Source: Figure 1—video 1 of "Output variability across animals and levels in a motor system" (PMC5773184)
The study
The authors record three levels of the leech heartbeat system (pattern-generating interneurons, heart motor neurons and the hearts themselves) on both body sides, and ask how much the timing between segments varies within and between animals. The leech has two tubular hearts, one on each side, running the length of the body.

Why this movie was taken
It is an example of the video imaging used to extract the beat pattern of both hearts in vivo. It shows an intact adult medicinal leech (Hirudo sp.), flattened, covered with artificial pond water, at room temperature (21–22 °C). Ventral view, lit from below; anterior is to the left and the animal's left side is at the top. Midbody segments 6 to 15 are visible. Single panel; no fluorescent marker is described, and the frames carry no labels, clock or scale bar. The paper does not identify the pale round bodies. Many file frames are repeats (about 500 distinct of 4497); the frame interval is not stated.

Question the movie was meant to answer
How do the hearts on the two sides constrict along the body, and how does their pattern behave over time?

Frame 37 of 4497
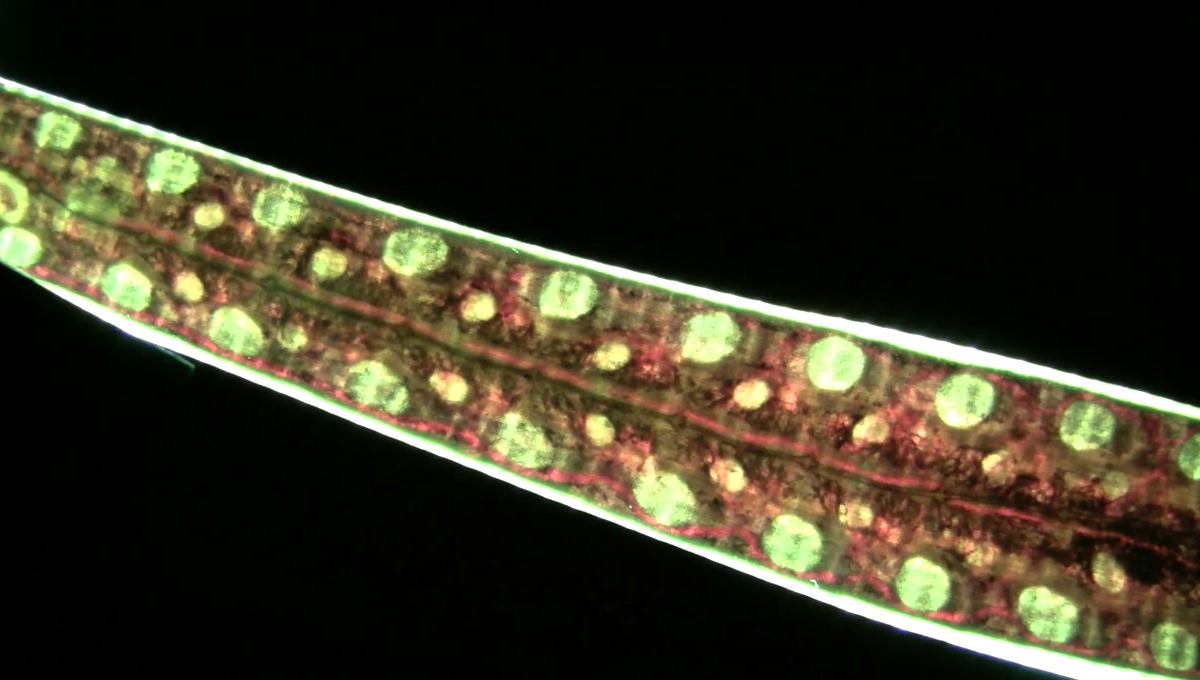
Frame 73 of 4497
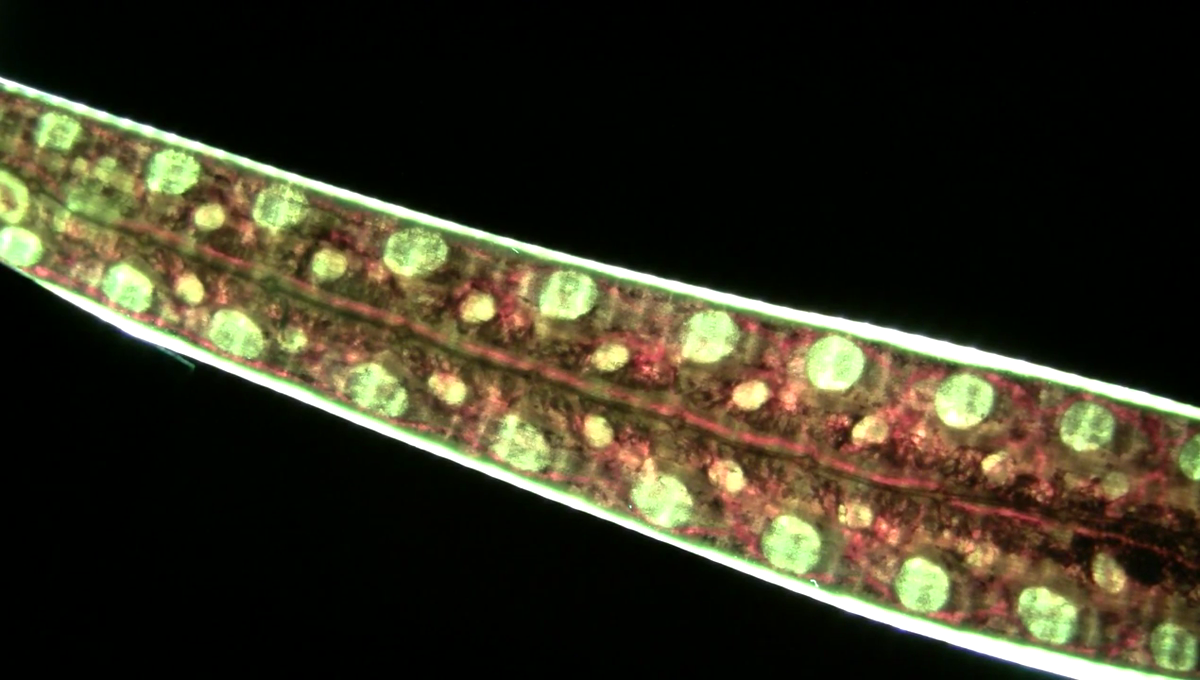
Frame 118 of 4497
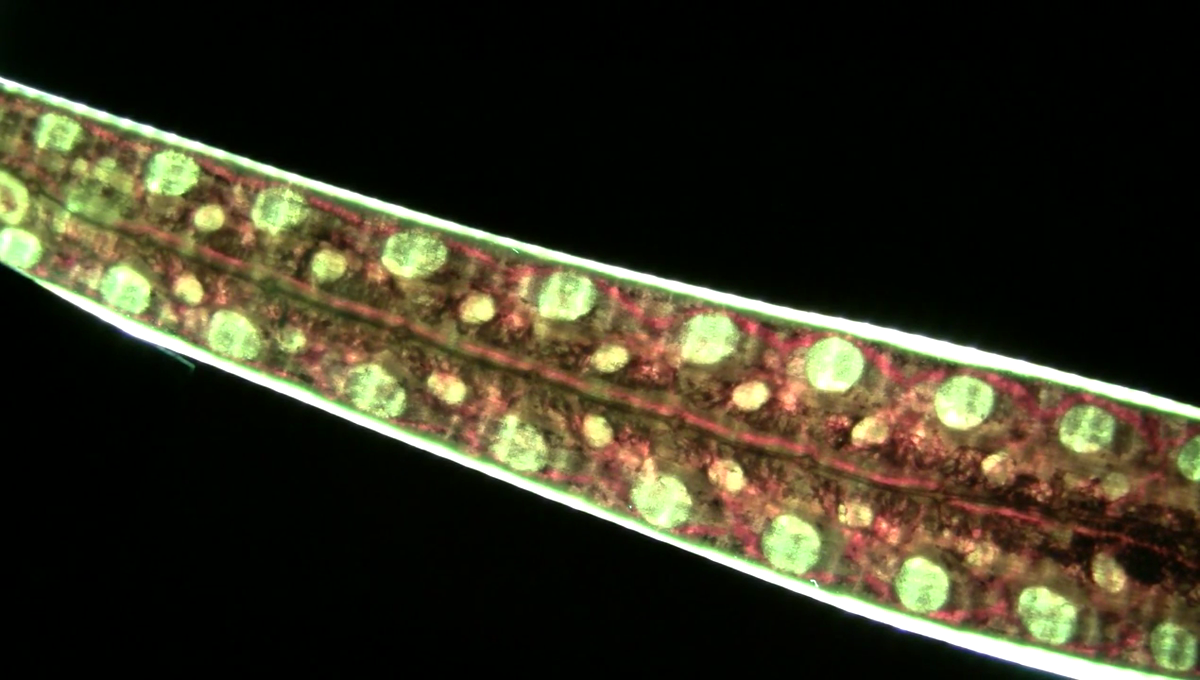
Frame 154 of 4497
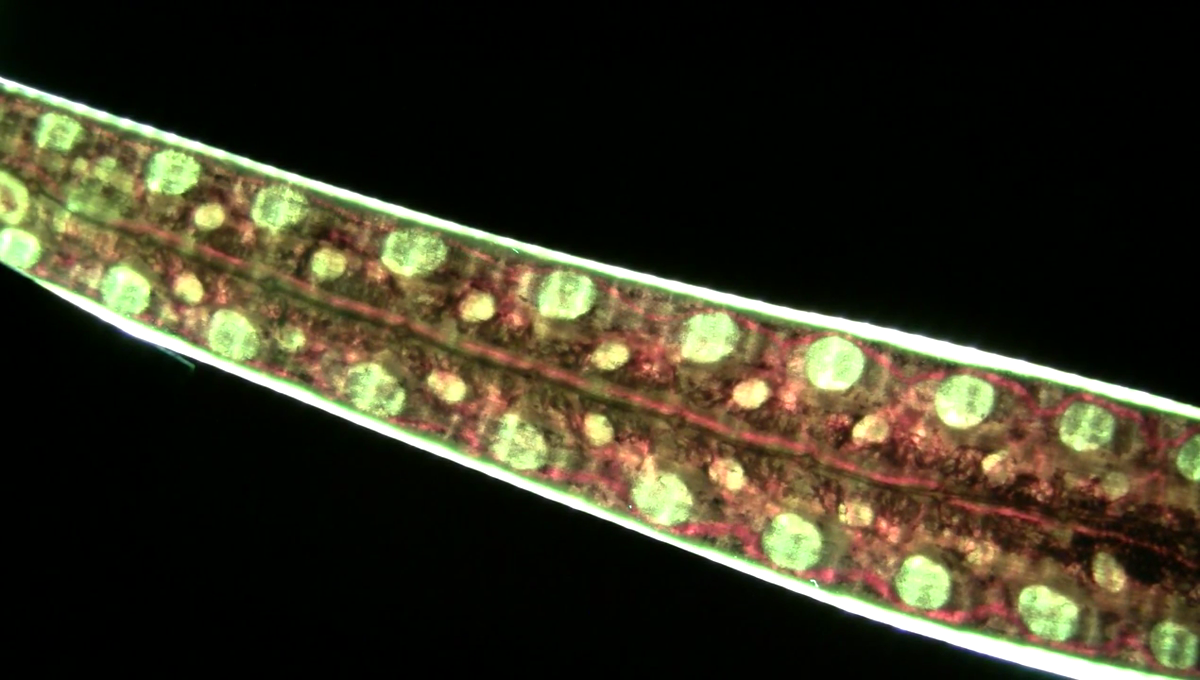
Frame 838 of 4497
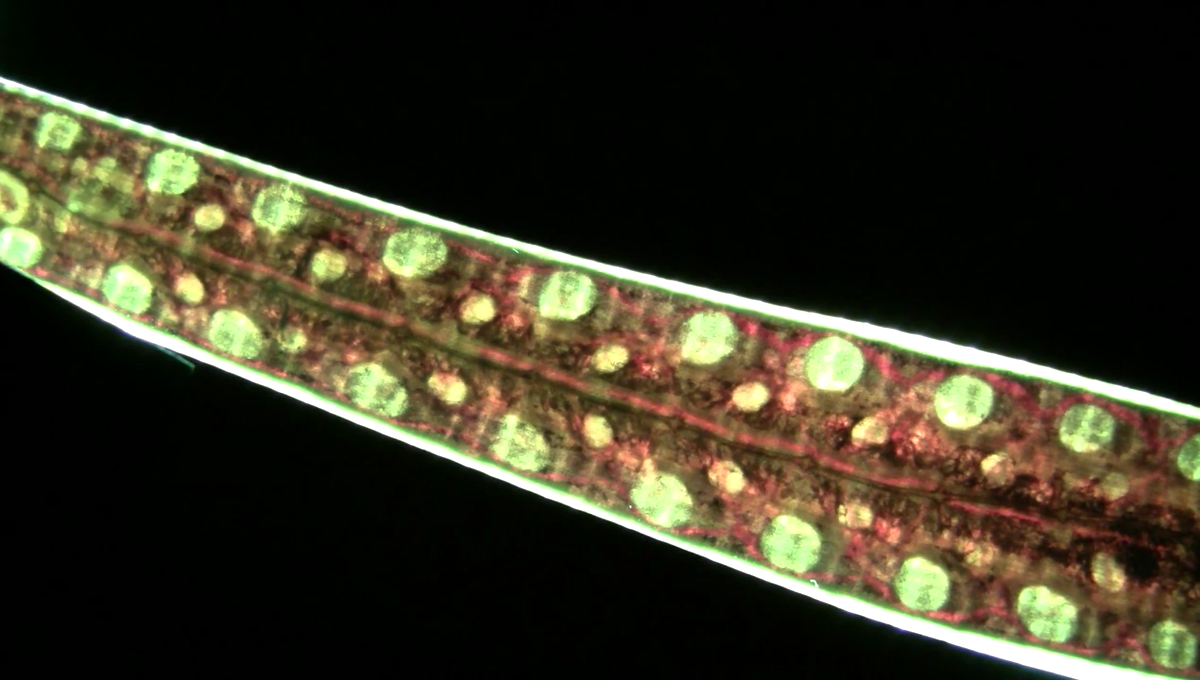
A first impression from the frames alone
The two hearts change mode on different schedules: left within about a beat, right over several beats. Seen: the left heart is nearly synchronous in its beat near frame 577 and empties rear to front by its beat near 720, whereas the right heart's rear-to-front lag shrinks gradually from about 340 to about 1000, so it begins earlier and finishes later. Established: mode exchange is attributed to one switch interneuron falling silent while its partner takes over, re-timing inhibition on both sides. Inference: if that exchange is abrupt, a graded right side suggests that premotor timing drifts before the switch, that several inputs change at different times, or that heart muscle and filling smooth an abrupt neural change. Only one exchange was filmed, and distinct images sample each beat coarsely.

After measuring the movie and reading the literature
One leech heart changes rhythm slower than other
In the one filmed swap of beating styles between a leech's two hearts, the left heart was nearly done within about a beat and the right took about four to five, but a second swap plotted from the same animal did not show this difference in timing.

Two limits come first. This is one exchange in one animal; the only other exchange I could see, plotted from the same animal in the opposite direction, re-times both sides within about two to three beats. And a direct left-versus-right comparison of schedules gives p=0.09. The deciding recordings, motor neurons and hearts on both sides over many exchanges, cannot be made from this file.

Leech hearts trade roles every few minutes: one tube empties as a rear-to-front wave while the other constricts almost at once, then they swap. I followed blood colour along both tubes and timed emptying in 28 beats per side.

Within this exchange the schedules look unequal. On the left, front-minus-rear lag goes -4.5, 5, 38.5 frames and then stays near 43. On the right it goes 49, 43.5, 40, 27.5, 16, 9, 4. Scatter far from the swap is about 3.5 frames. A sudden step is compatible with the left and rejected for the right, which needs at least about two intermediate beats. The left has the larger single-beat step in 48 of 48 front/rear block pairs, which overlap and so are not independent. A second colour channel and a second marker agree.

The right does not demonstrably start earlier: its first declines lie within error, and both sides first clearly depart in the same cycle. Right filling also changes quickly, so the slowness is in emptying only.

The change is mostly in the right rear segments, which run late for about four intervals (170, 168, 163, 161 against 154) while fronts nearly keep alternating. Graded motor drive to those segments is my leading but untested account (40%). Slow muscle entrainment and unloading of a full tube are serious rivals. Neural exchanges plotted from other preparations settle with about one intermediate burst on both sides, against a slow command.

The source paper appears to plot this very swap in Figure 1-figure supplement 1B (interval match r=0.88-0.98), where the slow right side can be read. Its text says both sides switch simultaneously, and its statistics average within steady states. What is left as new is the unequal time course of one exchange. I did not find it described, but the likeliest older papers were not available to read.

The movie legend states the starting modes the wrong way round: the left starts synchronous. Overall, a modest lead.

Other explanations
1) Heart muscle follows a later command slowly (about 25%). FOR: segments are described as entrained by motor input; right rear intervals stretch only to 1.1 cycle while the left rear advances fast. AGAINST: in the reverse exchange a left rear segment delays in one interval of about 1.2 cycle (read by eye).
2) Volume or pressure unloading of the formerly peristaltic heart shifts the optical marker (about 20%). FOR: right front amplitude fades with the lag; a similar fade in heart (L,8) on leaving peristalsis in Fig 2C2 (by eye); fast filling lag. AGAINST: it is rear timing that moves, at steady rear amplitude.
3) Both sides share one schedule and scatter makes the difference (about 10%). FOR: direct comparison p=0.09. AGAINST: the within-side step test, second marker, second channel; the ramp is also in the authors' trace.
4) Combination or other (about 5%).

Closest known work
PMC5773184 (opened) is nearest: the same exchange is plotted, and left-right differences in steady phase are reported; what is left is only the unequal time course of this exchange, undescribed. PMC3278399 (opened at passages): review; reciprocal switches every 20-40 beats, one switch cell active at a time, peristaltic side at high pressure; no per-side time course in the passages read. PMC6709225 (opened at passages): steady coordinations compared; no transition dynamics there. PMC5773176 (opened at search words): nothing on switches. Ten searches. Wenning 2004a,b, 2011, 2014 and Gramoll 1994, cited by the source and most likely to hold it, did not come up and were not read, so absence from print is weakly supported.

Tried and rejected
Repeated frames: no zero-difference pairs and no 9-frame artefact in the decoded series. Colour and marker choice: both alternatives agree. Early right drift: within error. 'The side leaving peristalsis always re-times slowly': contradicted by Fig 2C2 timing, though amplitude also fades there. A general cap on delay per beat: contradicted by the same panel. Direct side-versus-side test: p=0.09, did not reach significance.

